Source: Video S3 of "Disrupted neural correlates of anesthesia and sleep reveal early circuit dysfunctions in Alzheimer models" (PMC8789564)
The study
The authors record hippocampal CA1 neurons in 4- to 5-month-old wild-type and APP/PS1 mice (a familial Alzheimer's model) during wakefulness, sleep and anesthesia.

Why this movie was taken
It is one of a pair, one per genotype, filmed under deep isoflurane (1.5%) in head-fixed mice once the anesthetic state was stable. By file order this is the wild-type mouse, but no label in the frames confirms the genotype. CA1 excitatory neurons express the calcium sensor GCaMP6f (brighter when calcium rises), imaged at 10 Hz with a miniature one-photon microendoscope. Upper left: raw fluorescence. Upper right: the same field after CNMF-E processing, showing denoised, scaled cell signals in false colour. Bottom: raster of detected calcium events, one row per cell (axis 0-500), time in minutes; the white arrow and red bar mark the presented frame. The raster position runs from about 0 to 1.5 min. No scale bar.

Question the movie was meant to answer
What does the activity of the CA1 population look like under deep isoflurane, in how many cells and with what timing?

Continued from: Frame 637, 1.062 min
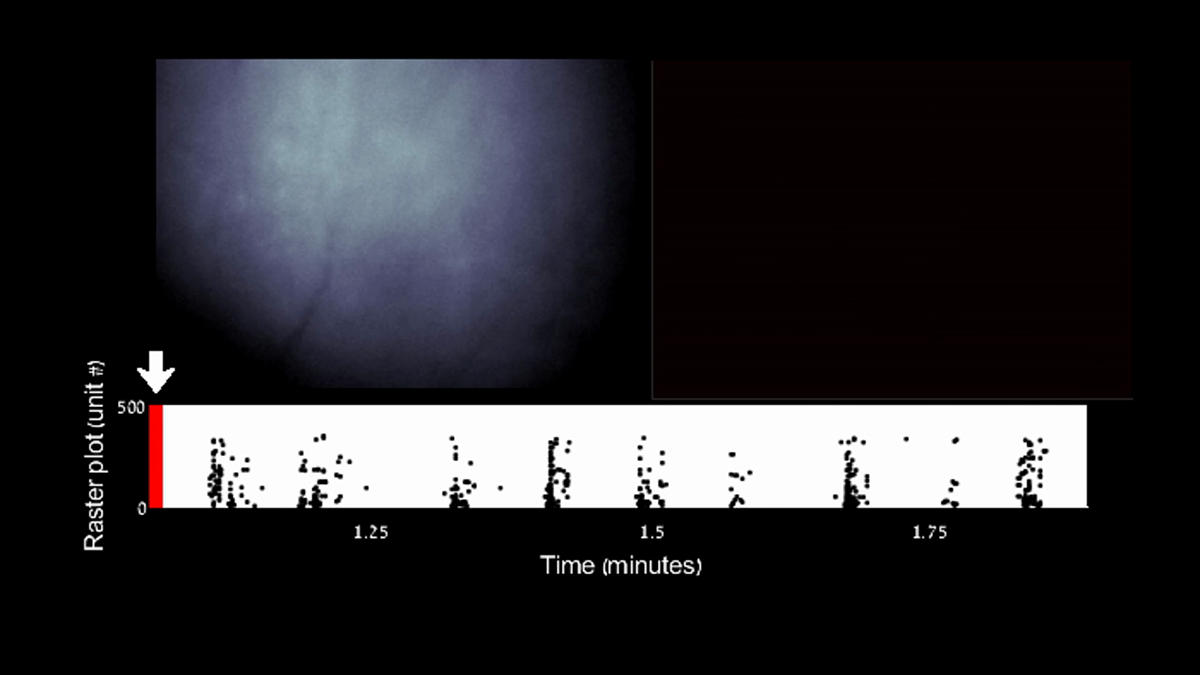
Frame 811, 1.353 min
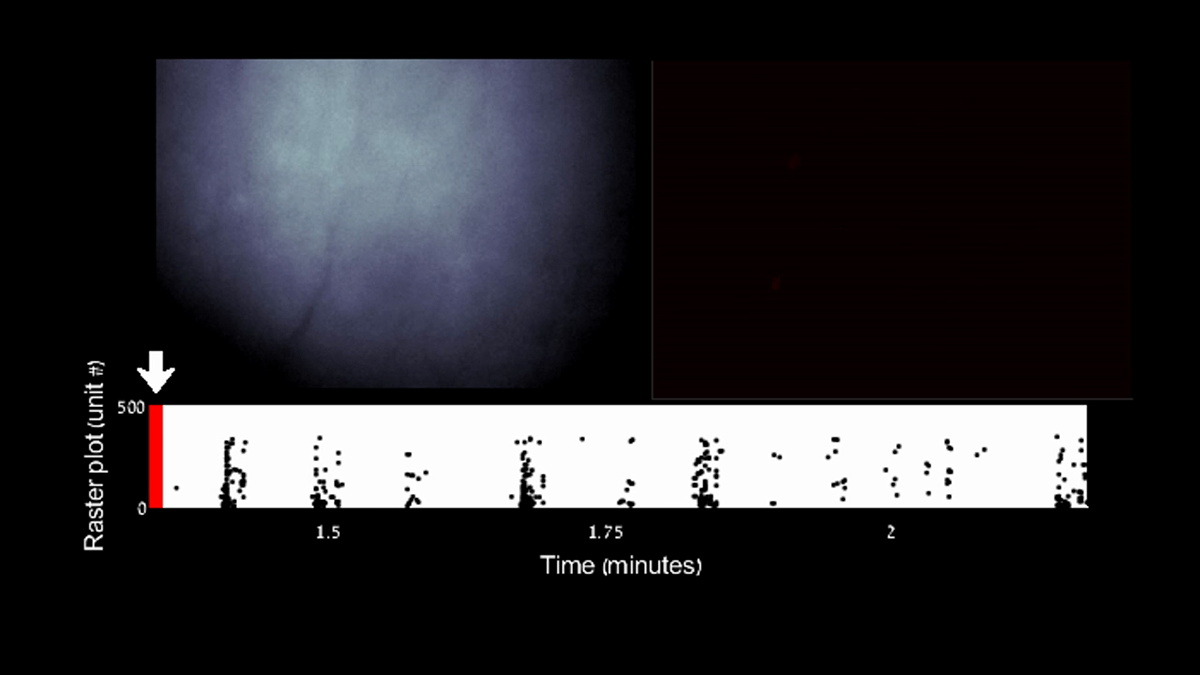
CA1 has passed through three more volleys, beginning about 5 to 8 s apart, and is settling back into shared silence. Brief windows of network excitability therefore keep recurring under stable anesthesia, with variable spacing and recruitment. The first was the broadest yet, with nearly 20 cells lit at its peak and close to 50 taking part over almost 3 s; its late members shared none with its early ones.

An upper pyramidal cell that led the volley near 0.44 min, and had been dark or faint since about 0.54 min, returns in the tail of that volley and dominates the second, where it brightens twice about 0.6 s apart. Its excitability or input probably changed over tens of seconds.

The third volley follows about 5 s in which only one faint cell appears, including 4 s of complete darkness. About eight cells then carry calcium signal, mostly in one part of the field. The upper leader and a close neighbour brighten strongly, the leader dips, and 0.6 s after its first peak it brightens again as a cell near the far edge lights up. Leader and neighbour both show in the raw view. Two faint cells remain now, the leader and another that persisted through the volley, either from later spikes or from slow calcium clearance. Despite its longer rest, this volley recruited fewer cells than the two before it, again pointing to variable drive.

Except for one isolated event, the raster predicts nearly 4 s of quiet before a denser volley.

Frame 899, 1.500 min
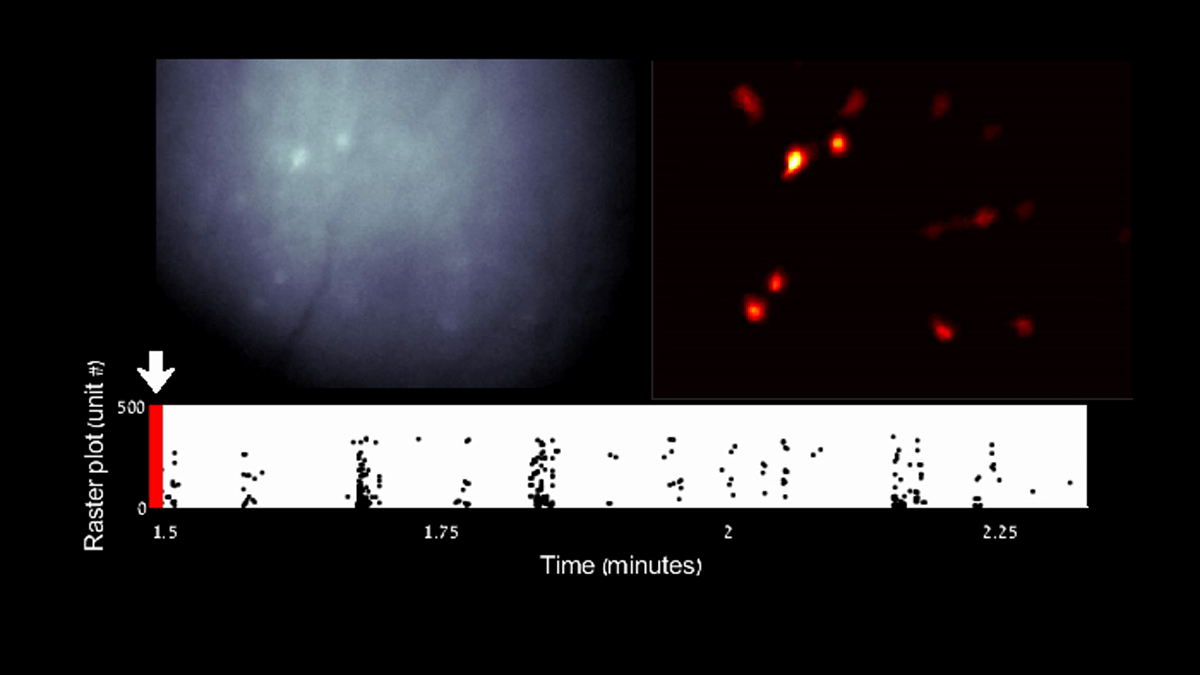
CA1 is in another volley, and most of the same pyramidal cells have fired in two successive events, evidence for a recurring core within the fluctuating membership. The expected dense volley lit about 25 cells at once out of silence, the highest peak of the recording, and the diffuse glow outside identified cells rose by about 10%. Some 0.8 s later only five or so cells remained, and the field then stayed dark for just over 3 s.

The present volley lights about 15 cells, and 14 of the 18 seen so far had also fired in the dense one. The brightest is the cell that led the dense volley and still glowed at the end of the one before it. Its upper neighbour, a lower pair and several cells across the field also return, while others drop out. The two strongest stand out in the raw view. The lower cell of that group is the most faithful member, visible in 16 of about 20 volleys so far. Repeated members probably have high excitability or share strong input, although bright GCaMP expression and good focus would also favour their detection.

The raster shows only a few more events in this volley, then a sparse cluster about 4 to 5 s later, so recruitment remains variable.

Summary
Under deep isoflurane, CA1 pyramidal cells stay mostly below threshold and fire only in brief, shared windows of excitability. GCaMP6f reports about 20 partial volleys in 1.5 min, lasting about 1 to 3 s, and for roughly half of the recording no cell is visibly lit. Recruitment is staggered: most members join in the first half of a volley, and those lit early and late are largely different. At 0.388 and 1.062 min no cell stood out, so the pauses spanned the sampled population. The longest fully dark stretch was about 4 s. The longest interval without a full volley, near 0.8 min, lasted almost 6 s but contained a weak event in which one cell fired clearly while the diffuse glow rose across the field. That glow rises by roughly 3 to 10% with most volleys, so neuropil or out-of-focus cells probably share them. A recurring core sits inside the changing membership: about half of the cells seen lit up in only one volley, whereas one lower cell fired in some 16, and successive volleys shared about twice as many cells as chance predicts.

The pattern probably reflects fluctuating excitatory drive, from CA3 or entorhinal cortex, briefly overcoming isoflurane-strengthened GABA-A inhibition and potassium leak. Longer rests tended to precede larger volleys, but with clear exceptions and partly because both grew over the recording, so rest is at most one influence. In other mice, isoflurane strengthened CA1 field rhythms at 0.1 to 0.2 Hz and grouped spikes below 0.5 Hz (PMC8016109), similar to this spacing. Without EEG, electrical or input recordings here, the resemblance to burst suppression and the source of the drive remain guesses.

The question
The movie answers the descriptive question clearly for detected calcium events, and only partly for firing itself. Activity is sparse and grouped in time: usually about 3 to 20 cells, at most about 25, are visibly lit at once, while raster rows reach about 350. Volleys start roughly 2 to 8 s apart, without a fixed period. Frames at 0.000, 0.070 and 1.500 min show different active subsets; those at 0.388 and 1.062 min show silence, and their rasters show that the grouping persists. Weak or single spikes may be missed. In one freely behaving recording from the same study about 20 cells were lit at almost any moment and the field never went dark, so silence, more than smaller active groups, separates deep isoflurane from that state. The companion deep-isoflurane recording, presumably from the Alzheimer's model, was dark only about a seventh of the time, with up to about 60 cells lit together. These are single recordings from different fields with unlabelled genotypes, so they illustrate the contrast but do not establish it.

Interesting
1. The upper leader cell has active and inactive epochs. It fires strongly at about 0.35 to 0.53 min, stays faint or dark until about 1.15 min, then rejoins repeatedly, often brightening twice within a volley, 0.4 to 0.6 s apart (near 1.2, 1.33 and 1.41 min). Its input or excitability may drift over tens of seconds, and each window may contain repeated input pulses. The double peaks are clear, their cause uncertain. Longer recordings with shuffled-membership tests, then whole-cell recording with simultaneous field potentials, could test this.

2. Near 0.77 min the diffuse glow rises by about 4%, as much as in small volleys, yet only one cell clearly fires. Before several volleys the glow also starts to climb about 0.2 s ahead of the first visible cells. Broad input may arrive at each window, with local inhibition deciding how many cells reach threshold. Confidence is moderate, because one-photon glow mixes neuropil with out-of-focus cells. Calcium imaging of CA3 axons, or two-photon imaging with field recording, could test it.

3. Volleys come about every 3 s in the first 0.25 min, but mostly 5 to 8 s apart after 0.8 min. Anesthetic depth may be drifting slightly, or this may be chance; confidence is low. Longer recordings with EEG, breathing and temperature, across stepped isoflurane doses, would distinguish these.

